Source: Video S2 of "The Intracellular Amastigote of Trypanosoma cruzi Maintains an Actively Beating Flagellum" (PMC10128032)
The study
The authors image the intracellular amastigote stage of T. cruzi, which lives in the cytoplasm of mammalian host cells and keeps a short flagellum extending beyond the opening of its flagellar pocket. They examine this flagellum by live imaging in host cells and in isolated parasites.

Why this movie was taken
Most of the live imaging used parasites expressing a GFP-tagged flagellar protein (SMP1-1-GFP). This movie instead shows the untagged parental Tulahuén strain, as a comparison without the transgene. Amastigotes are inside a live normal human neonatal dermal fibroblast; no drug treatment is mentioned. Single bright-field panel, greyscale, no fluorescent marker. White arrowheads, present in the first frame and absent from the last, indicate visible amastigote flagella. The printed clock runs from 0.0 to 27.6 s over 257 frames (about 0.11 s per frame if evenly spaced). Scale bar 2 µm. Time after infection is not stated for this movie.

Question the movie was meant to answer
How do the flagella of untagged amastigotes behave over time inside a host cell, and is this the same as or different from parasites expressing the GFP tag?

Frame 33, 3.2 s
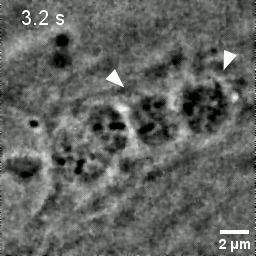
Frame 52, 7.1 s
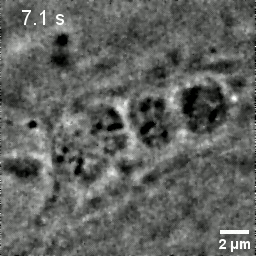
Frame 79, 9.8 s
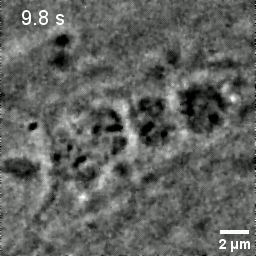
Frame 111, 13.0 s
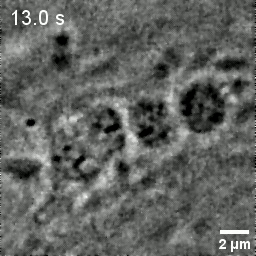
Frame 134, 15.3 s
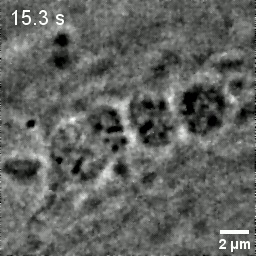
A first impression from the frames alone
Internal bar, possibly the kinetoplast, changes tilt together with the cell's own flagellum. Seen: the bar tends to steepen when the flagellum lies curved along the body edge (3.6-4.2, 14.6-16.1, 18.3-18.7 s) and to tip shallower when the flagellum swings away or is lost (4.4, 16.2 s). Neighbouring bars do not share this timing. Known: the kinetoplast is physically tied to the flagellar basal body in trypanosomatids. Inference: bending may torque the basal body and swing mitochondrial DNA inside the amastigote, so a short flagellum that does not propel the cell would still do mechanical work on its interior. The bar is unlabelled, the association is moderate, and rotation of the whole cell could move both.

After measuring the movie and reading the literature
One parasite's internal bar swings with its flagellum
In one Chagas parasite inside a living human cell, a dark bar that sits where its packed mitochondrial DNA should be tilts by roughly 15 degrees as its short flagellum swings, while the rest of that cell stays almost still.

First, what is missing: this is one cell, with no DNA stain, no basal-body marker and no paralysed control. None of the other five movies shows the bar.

The intracellular amastigote of T. cruzi keeps a flagellum of about 2.7 um that was long thought inert; the source paper shows that it beats. Does the beat move anything inside the parasite?

In the second parasite from the right, a dark bar lies close to where the flagellum enters. A map of which pixels change with the bar's tilt, made without telling the program where the flagellum is, draws the curved flagellum at that cell's left edge and little else. A flagellum score built only from pixels away from the bar, trained on one half of the movie and tested on the other, tracks the bar at r = 0.68; no time-shifted control does as well, and the two neighbouring bars do not follow it. The link holds on both sides of a 2 s cut. Averaged over 16 switches, the bar steepens from 39 to 55 degrees in about 0.3 s; single switches were not counted.

Between the two flagellar states, the flagellum turns 16-18 degrees and the bar 14-19. The cell's granules shift less than 0.2 px where rotation of the whole cell would move the upper ones nearly 3 px. That meets the first reader's main refutation test.

Some results pull the other way. Frame by frame, flagellum and bar angles correlate at only 0.36, and sorted by bar angle the bar turns 34 degrees but the flagellum 16-20, so a rigid unit is not established. A tighter bar outline lowers r to 0.55. The flagellum's image alone can add 4-8 degrees of apparent tilt; changes outside its zone give 9-16, and the bar's far side, 0.76 um away, moves in step.

The likeliest reading is that the bar is the kinetoplast, the packed mitochondrial DNA, turning with the flagellar base. The paper's electron micrograph shows a rod lying across the basal body, and in T. brucei the two are joined. This identity is inferred. What drives what is untested: the movement is simultaneous within 0.1 s, and the proposed mechanical work is speculation. A second bar also rotates, but its flagellum cannot be identified.

The source does not report this. Papers found describe the tether and slow cell-cycle movement, not beat-by-beat swinging. Given the tether, it is expected in hindsight. Live DNA and basal-body markers in many beating and respiration-inhibited amastigotes would decide it.

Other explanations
(a) Optical contamination, where the moving flagellum's image alters the bar's outline. Probability 0.17. For: flagellum-zone changes alone add 4-8 deg to the fitted angle, and |r| outside the bar still reaches 0.64 at 12-16 px from the flagellum. Against: changes outside that zone alone give 9-16 deg, and the bar's far side, 11 px (0.76 um) away, correlates at -0.69 (null maximum 0.46).
(b) Another body attached to the flagellar pocket or base rather than the kinetoplast. Probability 0.12. Position, length (about 0.8 um by eye) and near-perpendicular orientation favour the kinetoplast, but no stain exists.
(c) Whole-cell rotation, the first reader's main worry. Probability 0.03. An 8 deg turn per SD would move the top granules nearly 3 px; they move about 0.2 px. There is a real but tiny granule shift, and out-of-plane tilt is not excluded.
(d) Drift, focus or host-cell flow. Probability 0.03. A small shared shift does exist (P1 dx r -0.34, about 0.13 px), but it is nine times smaller than the bar's movement, and neighbouring bars' angles do not follow.

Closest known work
Nearest: PMC4746817 (passages opened): the kinetoplast is physically joined to the basal bodies in T. brucei, and a new basal body rotates slowly during the cell cycle. Left as new: visible beat-by-beat tilting, in a living T. cruzi amastigote, n = 1.
PMC9242489 (passages opened): components of that link in T. brucei; genetic, not motion.
PMC10128032 (source, opened): same movie and beating; no moving kinetoplast.
PMC10470501 (commentary, opened): why the amastigote flagellum beats, including possible turning of the cell body; nothing on kinetoplast rocking in the text returned.
PMC8217517 (passages opened): in mammalian sperm, tail beating is coupled through a compliant basal complex to head kinking; related idea, different cell, whole head moves.
PMC7595685 (passages opened): high-speed imaging of flagellar structures in swimming Leishmania for beat polarity; no kinetoplast rocking in the passages seen, not read in full.
PMC11148470 (abstract opening only, not opened): flagellar transport in beating Leishmania.

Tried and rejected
Matched-filter bar angle: noisy (lag-1 correlation 0.2), fails in some frames; used as a second check only. Orientation of the top granule pair: too noisy as a rotation control, replaced by patch displacement. Bar leading the flagellum: interval includes zero. Fixed angle between bar and flagellum (about 85 deg): holds for the two-state averages but not across bar-angle quintiles, so perfect rigidity was dropped. P3 and P4 as repeats: their surroundings correlate with the bars but no flagellum could be assigned. GFP movies: one segmentation failed, two confounded. One script stopped partway on a library error; its GFP part was rerun.

